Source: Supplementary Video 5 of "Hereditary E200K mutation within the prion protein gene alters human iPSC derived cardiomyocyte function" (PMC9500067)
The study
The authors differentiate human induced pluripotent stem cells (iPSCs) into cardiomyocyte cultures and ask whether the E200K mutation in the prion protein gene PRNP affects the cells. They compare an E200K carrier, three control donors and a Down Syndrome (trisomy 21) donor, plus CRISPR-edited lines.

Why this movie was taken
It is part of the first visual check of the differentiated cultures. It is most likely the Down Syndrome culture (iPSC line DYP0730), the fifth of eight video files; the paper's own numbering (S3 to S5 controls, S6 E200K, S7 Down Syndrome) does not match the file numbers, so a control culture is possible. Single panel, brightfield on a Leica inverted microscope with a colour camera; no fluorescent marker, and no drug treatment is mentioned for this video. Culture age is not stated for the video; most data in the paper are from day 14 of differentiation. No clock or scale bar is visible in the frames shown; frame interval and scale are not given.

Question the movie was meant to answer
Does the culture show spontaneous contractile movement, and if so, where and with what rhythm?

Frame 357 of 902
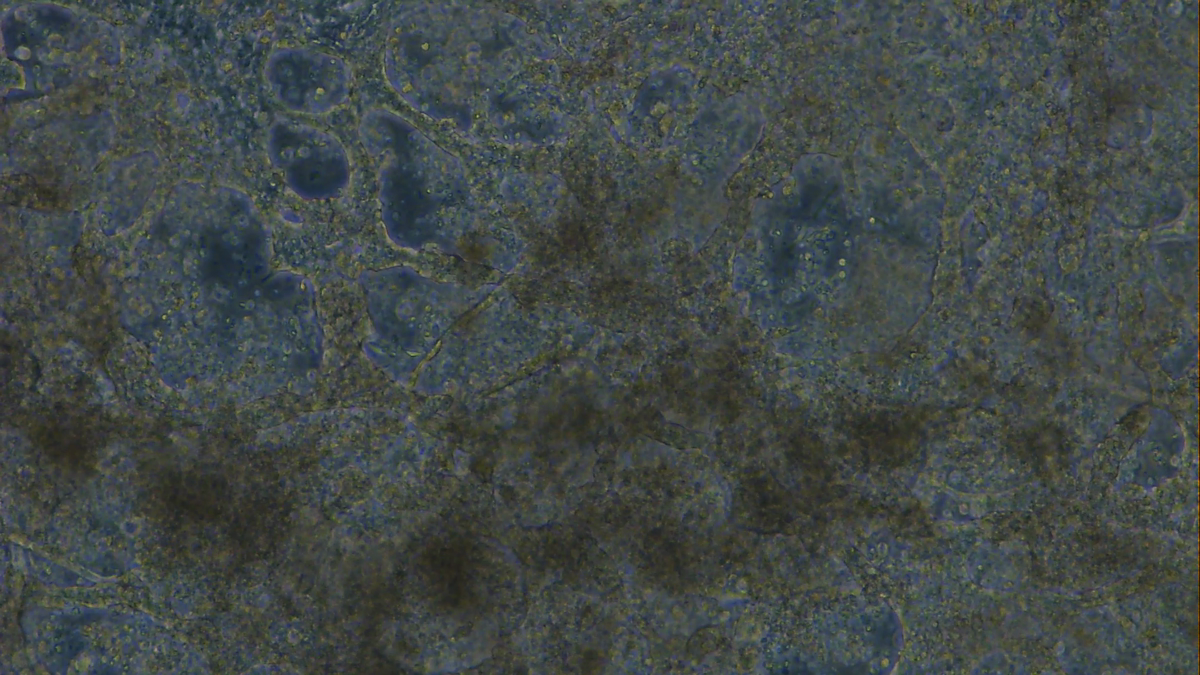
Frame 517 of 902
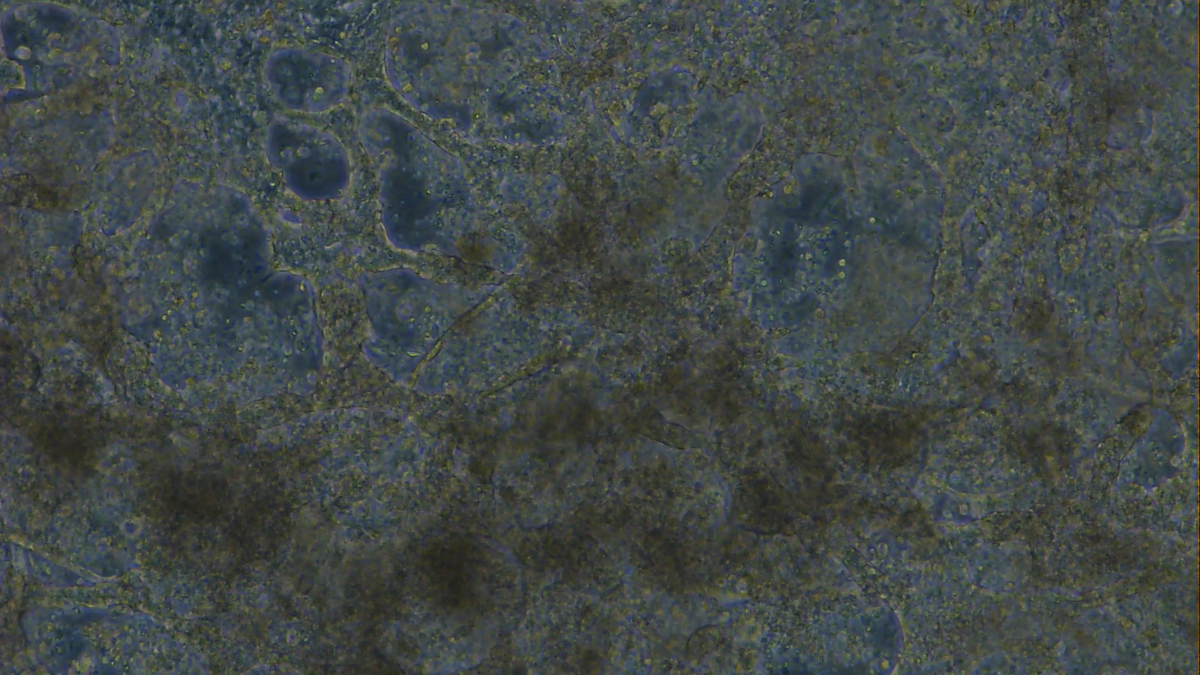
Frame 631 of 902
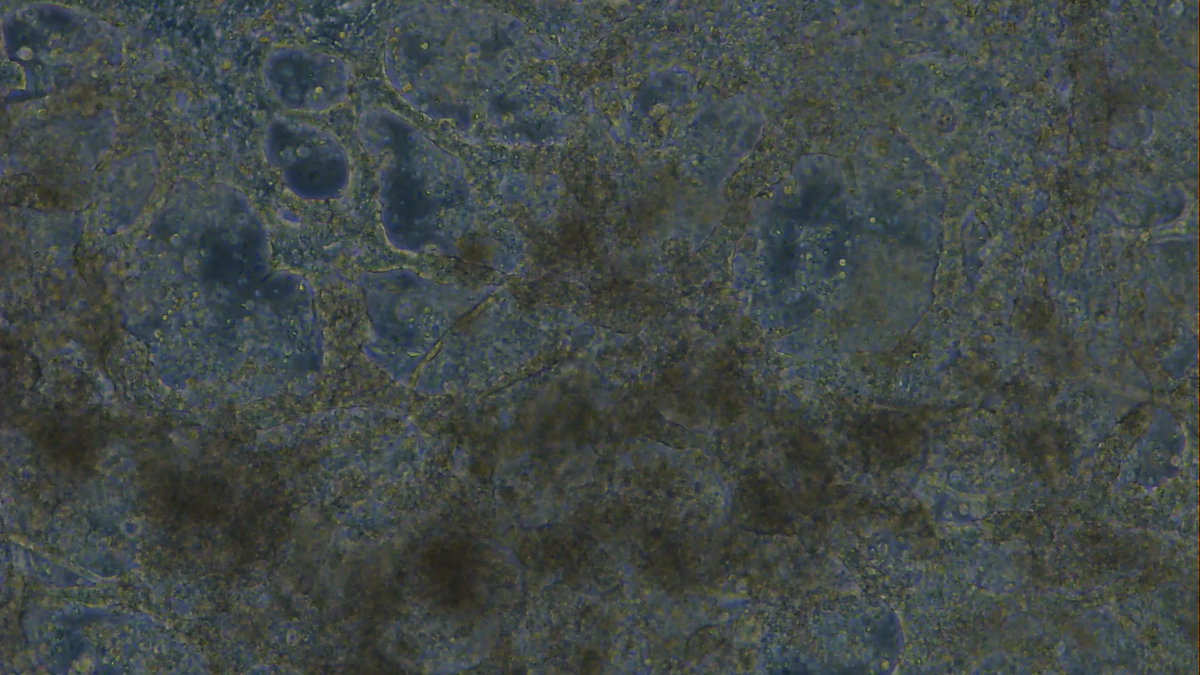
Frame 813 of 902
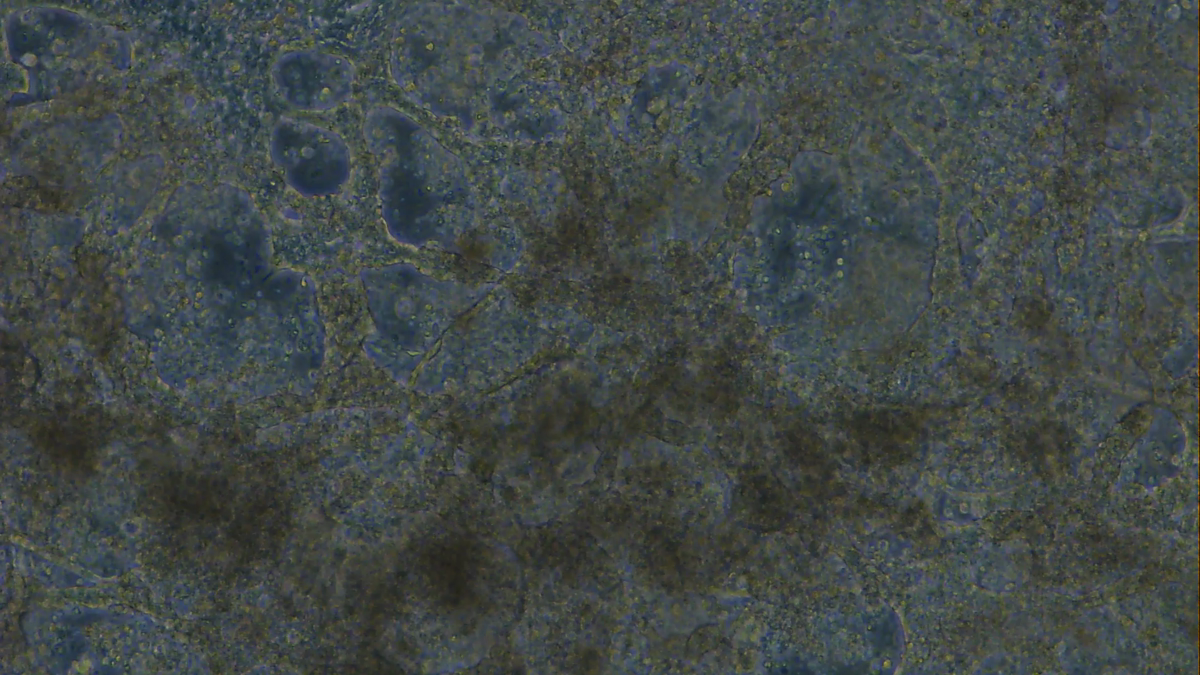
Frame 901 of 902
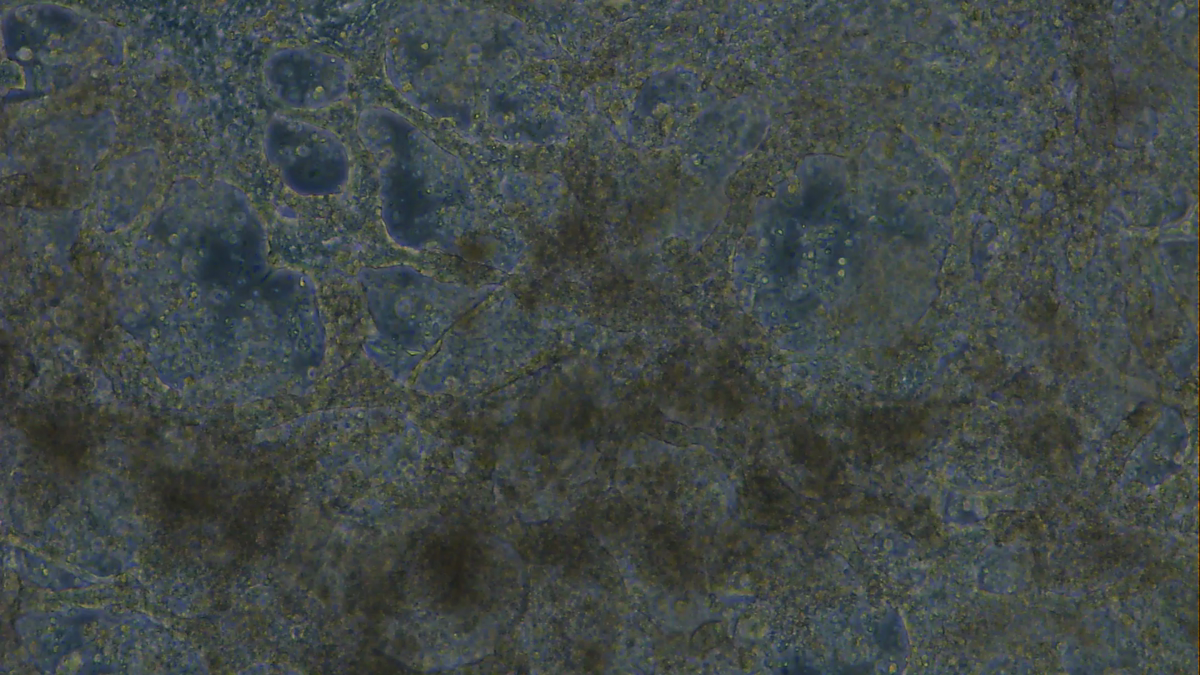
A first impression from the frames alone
The contraction order switches within one cycle and stays switched. Seen: until the beat that peaks on the right near frame 648, lower right and upper-left tissue start almost together and the right-hand mass follows the upper left by 8 to 14 frames. In the next beat early shortening in the lower right is weak or absent, shortening sweeps from the upper left across the top, and the right mass follows about 30 frames later. The new order lasts to the end of the movie. Established: dominant-pacemaker shifts and conduction block both occur in cardiomyocyte cultures. Inference: the lower route or source feeding the right flank failed and tissue nearer the upper left took over. The background mentions no treatment and does not predict a spontaneous switch.

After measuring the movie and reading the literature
A heart-cell sheet changes which side beats first
In one untreated sheet of control human heart-muscle cells, beats first entered from the bottom of the view, slowed over several cycles while the upper left contracted ever earlier, and then entered from the upper left for all four remaining measured beats, as if one natural pacemaker took over from another.

The cause cannot be tested here: there is no electrical or calcium signal and both origins lie at or beyond the edge of the view. The change itself is real, once, in one movie.

In 8 of 8 early beats shortening starts along the bottom edge, reaches the upper-left window and the lower right almost together (299 and 301 in one beat), and ends on the right. In 4 of 4 final beats it starts in the upper left, crosses the top, reaches the bottom-middle about 12 frames after the upper-left window and the right edge about 30 after. Repeating the analysis at another resolution and with two reference images gives the same order. Matched-phase frames align within 0.2 px, and plain frame differences show the missing bottom onset.

The first description needs two corrections. The lower right still shortens, late and at first weaker (2.06% against about 2.9%). And the change takes four beats: from beat 9 the interval stretches from 53 to 56-58 frames, the top-left moves from 5 frames behind its neighbour to 3.5 ahead, and the activation map's match to the old order falls to 0.74-0.83, then below 0.6 from beat 13.

The best reading is a pacemaker handover: a slowing lower source, a few fusion beats, then capture from the upper left. Two results limit it. The upper-left intervals before capture (51 to 58) and after it (52 to 56) are not faster than the original 53, so this is escape from a slowing leader rather than overdrive by a faster one. And the bottom-middle, due near 676, fired only at 695, though the new wave reached the window at 683; so failure or exit block of the lower source, the first reader's view, may be the last step or the whole cause.

The supplement names the file as control line HYS0103, so this is not a Down Syndrome effect. None of four other movies switched, but only two were strong tests. The paper uses the video to show beating and plots no activation maps in the figures opened.

Pacemaker translocation with a transitional state is published in stem-cell-derived monolayers (PMC8920264), and takeover after slowing is proposed for mouse cultures (PMC9541716). This is a clean new example of a known behaviour. Its practical point is that interval variability in one sheet was 0.035 or 0.085 depending on where it was read.

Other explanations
1. Failure of the lower source or exit block, with the upper left merely escaping (first reader's view; about 25% as the whole cause). For: bottom-middle was due at about 676 (618 + 58) but fired at 695, while the window shortened only at 683, so the bottom was silent before the new wave visibly arrived; simple overtaking by a faster rival does not explain this. Against: the order began changing at beat 9, four beats earlier. Failure may be the last step of a handover, and progressive exit slowing could mimic both. Off-field resetting is not excluded.

2. One off-field source changing route (about 5%). For: both entries are at the edges. Against: in the same cycle the upper left keeps 50-54 frames while the bottom takes 70-78, so path delay would have to change by about 20 frames.

3. Re-entry (under 3%). No circulating front was seen in the averaged rate maps; off-field circuits were not testable.

4. Stage or focus shift, spliced frames, compression, or tracking reference (under 2%). Tested and rejected.

5. Passive traction alone (under 3%). Reversed order and unequal intervals are hard to get from pulling; no test with contraction uncoupled exists.

The percentages are judgements, and rivals 1 and 2 overlap with the main reading.

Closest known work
NEAREST: PMC8920264 (opened). Pacemaker translocations in 2D stem-cell-derived cardiomyocyte monolayers on 120-electrode arrays; one settles within beats, another has 'a clear transitional state'. Same: spontaneous relocation, transition, stable period. Differs: electrical, studies the statistics of stable periods; the passages read do not link moves to prior slowing.

PMC9541716 (opened). Murine cultures, 12 electrodes; origins at the edge switch frequently, and the discussion proposes that when the primary region slows another takes over. This is the mechanism offered here. Differs: mouse, pattern changes described as abrupt and irregular.

PMC4452796 (opened). Neonatal rat calcium mapping; means of 1.3-2.8 activation sites in 30 s recordings.

PMC9135279 (opened). Software detecting such translocations.

PMC5684290 (abstract only). Model: the steadier, not the faster, cell leads.

LEFT AS NEW: only one mechanically resolved example in which slowing, a partial shift over four beats and final transfer are followed region by region.

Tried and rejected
Artefacts (shift, focus, repeated frames, compression, reference image) tested and rejected. 'Within one cycle' rejected: four transitional beats. A perfectly smooth transition is also not claimed: map correlation drops at beat 9 and again at beat 13. 'Lower right absent' rejected. A simply faster rival clock rejected: new intervals are no shorter than the original 53. The extreme upper-left corner was dropped as a source marker, because its trace is edge-distorted. The automatic beat clock of a check missed late main-movie beats; it was replaced by an upper-left clock in a check. An earlier draft said five remaining beats; four are measured.

